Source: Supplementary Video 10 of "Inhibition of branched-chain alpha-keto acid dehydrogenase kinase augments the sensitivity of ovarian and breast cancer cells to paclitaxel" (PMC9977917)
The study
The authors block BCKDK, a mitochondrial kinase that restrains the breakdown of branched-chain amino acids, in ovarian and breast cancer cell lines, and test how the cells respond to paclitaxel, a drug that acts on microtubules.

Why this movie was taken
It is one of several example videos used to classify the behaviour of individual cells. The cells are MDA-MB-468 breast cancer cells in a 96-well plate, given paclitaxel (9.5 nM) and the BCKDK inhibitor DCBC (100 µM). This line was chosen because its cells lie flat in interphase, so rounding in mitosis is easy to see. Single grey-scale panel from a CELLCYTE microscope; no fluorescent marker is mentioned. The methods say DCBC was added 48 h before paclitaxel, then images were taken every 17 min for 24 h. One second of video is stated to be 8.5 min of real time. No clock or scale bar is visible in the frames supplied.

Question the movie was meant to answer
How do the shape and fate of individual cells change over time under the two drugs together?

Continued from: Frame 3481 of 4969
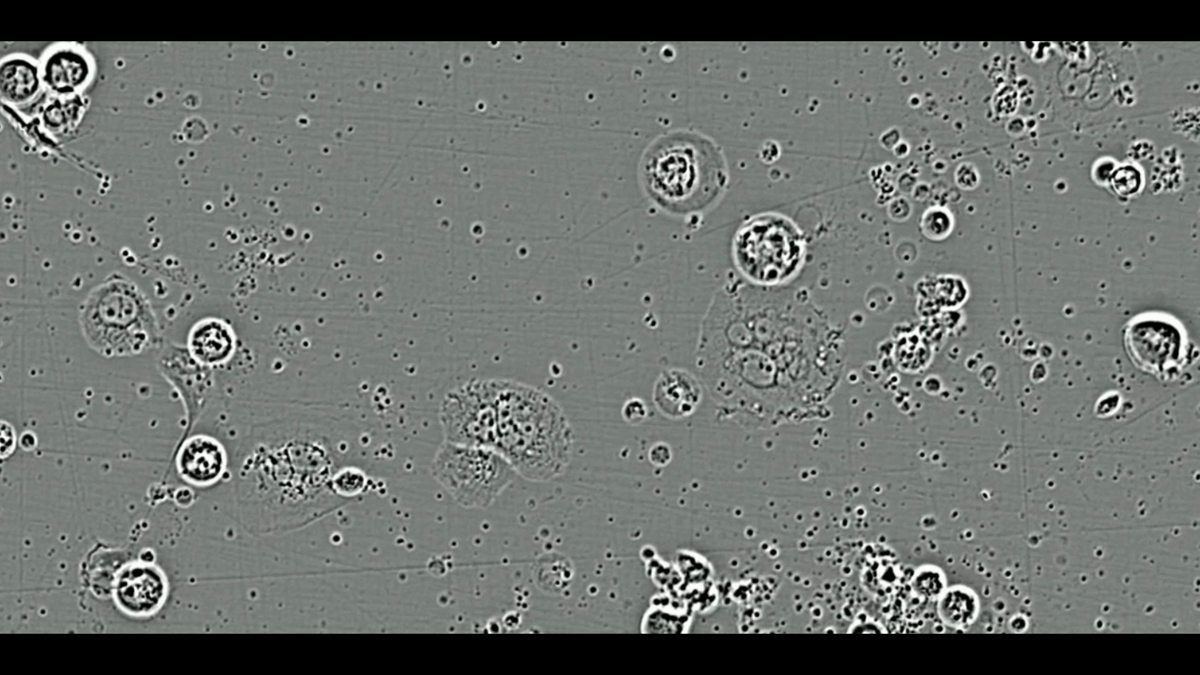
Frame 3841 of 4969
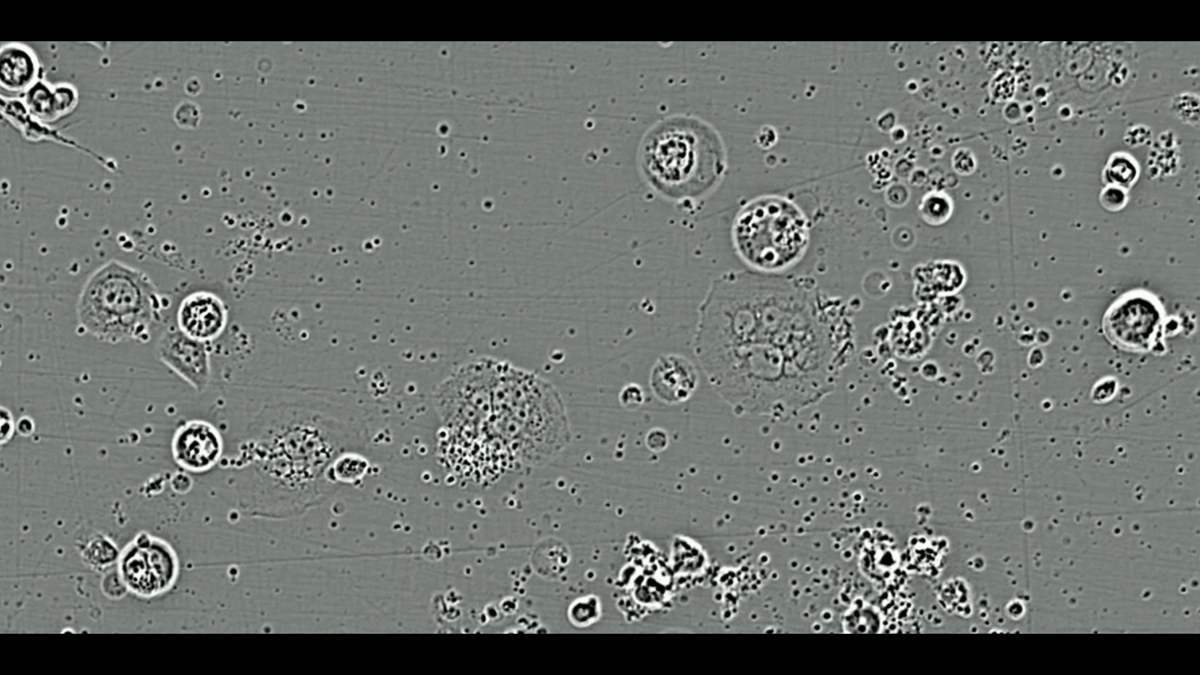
Several cells now die, from either a flat or a rounded state. The smaller of the two attached interphase cells keeps its border for about half an hour, then within about 17 min becomes a beaded mass without first becoming a sphere. That pace fits apoptosis directly from interphase, probably with caspase-driven cortical contraction; by the end its granules have loosened over its still-spread multinucleate partner. At the lower edge, two smooth spheres shrink into granular remnants, each within about half an hour. One is the cell that blebbed from the flat state, so its path from flat to collapse took a little over 2 h. That order fits apoptosis passing into secondary necrosis.

The lobed cluster at the lower edge does not simply fall apart. Its main body, as far as it can be followed at the field's edge, gathers within about an hour into one smooth, thick-rimmed sphere beside some granular fragments, then lobes again. Its fate is still open.

The arrowed cell stays spread and multinucleate, with beaded ruffles late at one edge. Its round neighbour's rim thins, its vacuoles stand apart and its diameter has grown by about a third since about 3 h, suggesting swelling toward membrane failure. At the left, the thin motile cell retracts its tail; the sphere it had been linked to stays round and undivided.

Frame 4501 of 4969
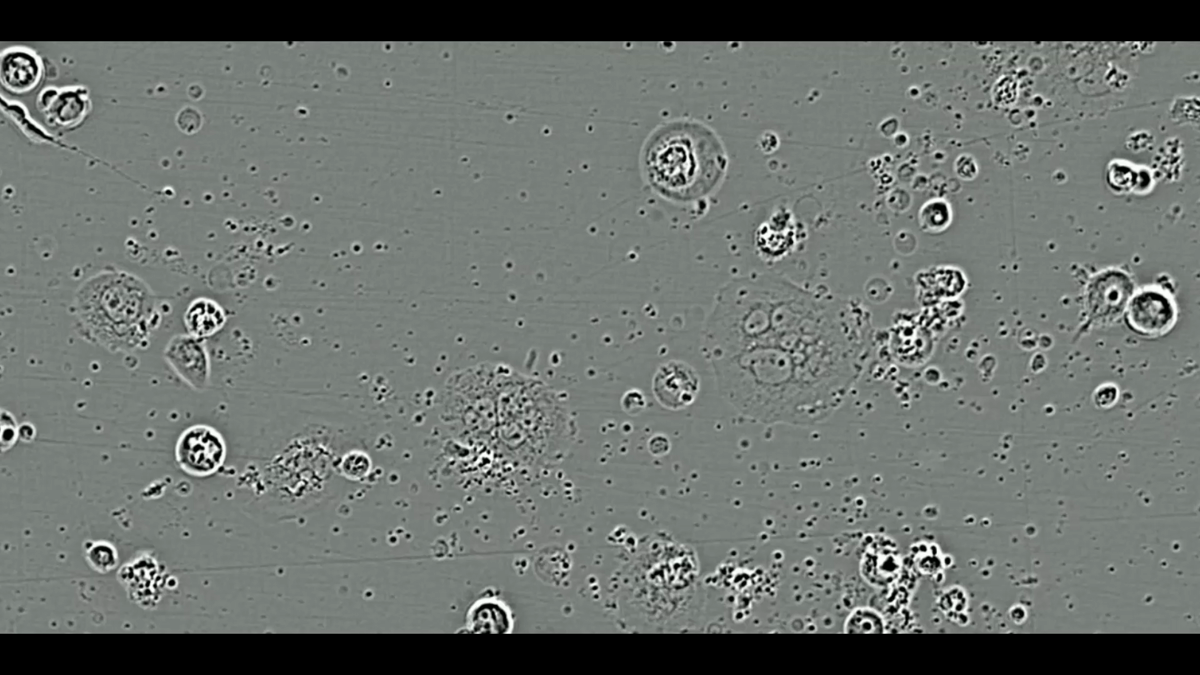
Two cells come out of rounding alive. The large cell at the right, round for some 19 h, ruffles and lobes for about an hour, then within about 17 min resolves into three smooth, touching bodies. An hour later two remain: one respreads with ragged protrusions and then shows a nucleus with a nucleolus-like spot, while the other stays round. The third has probably fused back, as in the arrowed cell, though it could be hidden. Paclitaxel-induced extra spindle poles would explain this, but no chromosomes are marked.

The once-lobed cell at the lower edge smooths into a sphere, then flattens over about half an hour into one broad cell, some 5.5 h after it rounded. It has therefore survived undivided, by slippage or a failed division, and its lobes were not apoptosis.

Three spheres collapse instead. The arrowed cell's upper neighbour, swollen and vacuolated, shrinks to a granular remnant within about 17 min, roughly 18 h after rounding. The former migratory cell clears around one dark body, swells and crumples at about the same time, and the sphere beside the kite cell shrinks within the next hour. All three had blebbed from the flat state before rounding, so apoptosis ending in secondary necrosis is likelier than death in mitosis.

The arrowed cell remains spread and multinucleate.

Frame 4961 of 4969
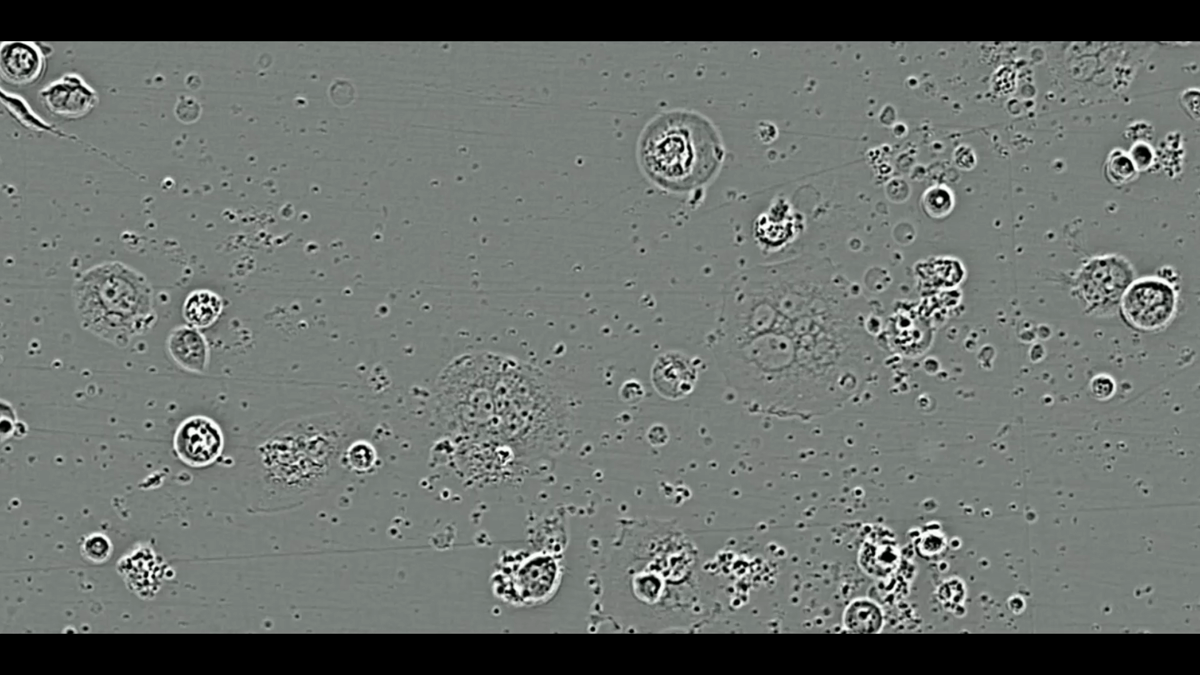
Another rounded cell respreads. In a separate group above the left-hand cells, beside a different spindle-shaped cell, a small lobed cell becomes smooth and round within about 35 min, then about an hour later spreads into one angular cell with pointed attachments. Mitotic slippage or a failed division is possible, though it may simply have re-attached. The former kite cell stays spread beside the collapsed sphere, while the sphere it once seemed to tow is still round and unchanged, so that sphere's fate is unrecorded.

At the lower edge, a round cell elongates and flattens within about 35 min, then contracts again and becomes a blebbing mass over the next hour or so, shedding granules. Regaining adhesion did not rescue it; apoptosis is probable, though the cell next to it lobed and recovered, and that one remains flat.

The respread daughter at the right keeps reworking its protrusions, but its single nucleolus-like spot gives way to several dark spots and granules, while its round sister's contents coarsen. Both may be stressed, although focus could contribute.

The arrowed cell ends fainter and ragged but still spread, with several nuclear outlines: one undivided, multinucleate survivor, with its later fate unrecorded.

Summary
MDA-MB-468 cells normally lie flat, round up for mitosis and respread as two daughters. Paclitaxel disturbs the spindle by stabilising microtubules; DCBC should release branched-chain amino acid breakdown, which this movie cannot show. Times assume 17 min per 60 frames, or about 23.5 h in all.

The arrowed cell, most likely the angular one with several nuclear-looking compartments, rounded within 17 min at about 2.8 h. It stayed smooth for about 3 h, probably in mitotic delay, blebbed from about 6 h, and cleaved into three unequal bodies by about 8.2 h. Two had merged by 9.6 h, the last border went at about 13 h, and one multinucleate sheet remained attached at the end. Its neighbour blebbed while still flat at about 1 h, was a sphere by 2 h, filled with vacuoles, swelled and collapsed at about 20.4 h. At the right, a cell round from the start attempted a three-way division at about 19.5 h, leaving one spread and one round product.

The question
The movie answers partly, and cells follow at least three courses. Some round smoothly and flatten again as one cell: the arrowed cell after an undone three-way cleavage (frames 631–2851), a lower-edge cell after lobing for hours (3088–4294), and two smaller cells more simply (2134–2611, 4654–4834). The paper's legend accordingly lists this movie under rounding and re-flattening without division. Others bleb straight from the flat state, become spheres within about 1–4 h, and later collapse (four cells followed; 208–4528). A few fragment without rounding (1531, 3691). No clean two-way division was identified.

Lobing preceded division, recovery and death alike, so it does not decide fate; whether a cell blebbed before or after rounding was more telling. Without a chromosome marker, mitosis and slippage are inferred. The paper's paclitaxel-only movie of this line also shows lobed and fragmenting cells, and single chosen fields cannot be compared for rates, so none of this can be assigned to BCKDK inhibition or the combination.

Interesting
First, the arrowed cell's nucleus already looked multilobed or micronucleated at frame 1. An earlier failed mitosis, before or during DCBC pretreatment, could have left extra centrosomes that favoured multipolarity. Confidence is moderate for the nucleus, low for the cause. Filming H2B and centrin reporters from before DCBC, with each drug alone, would test it.

Second, cell borders were undone more than once: two of the arrowed cell's products merged within about 1.5 h, its last border vanished about 5 h after cleavage, and two attached flat cells also became one at about 3.5 h. In another cell line, most tripolar divisions failed to give three daughters [PMC10602348]. Late abscission failure is likelier than fusion of separate cells, but I am surer of the merging than of the mechanism. Midbody and membrane markers, or photoactivating one daughter's cytoplasm, would distinguish these.

Third, the bleb-first spheres lasted from about 1 h to 18 h before collapsing. This suggests apoptosis from interphase ending in secondary necrosis, rather than mitotic arrest; confidence is moderate. If so, counting every round cell as mitotic would overstate arrest. Cyclin B1, caspase and membrane-permeability reporters, with and without caspase inhibitor, would order these events.

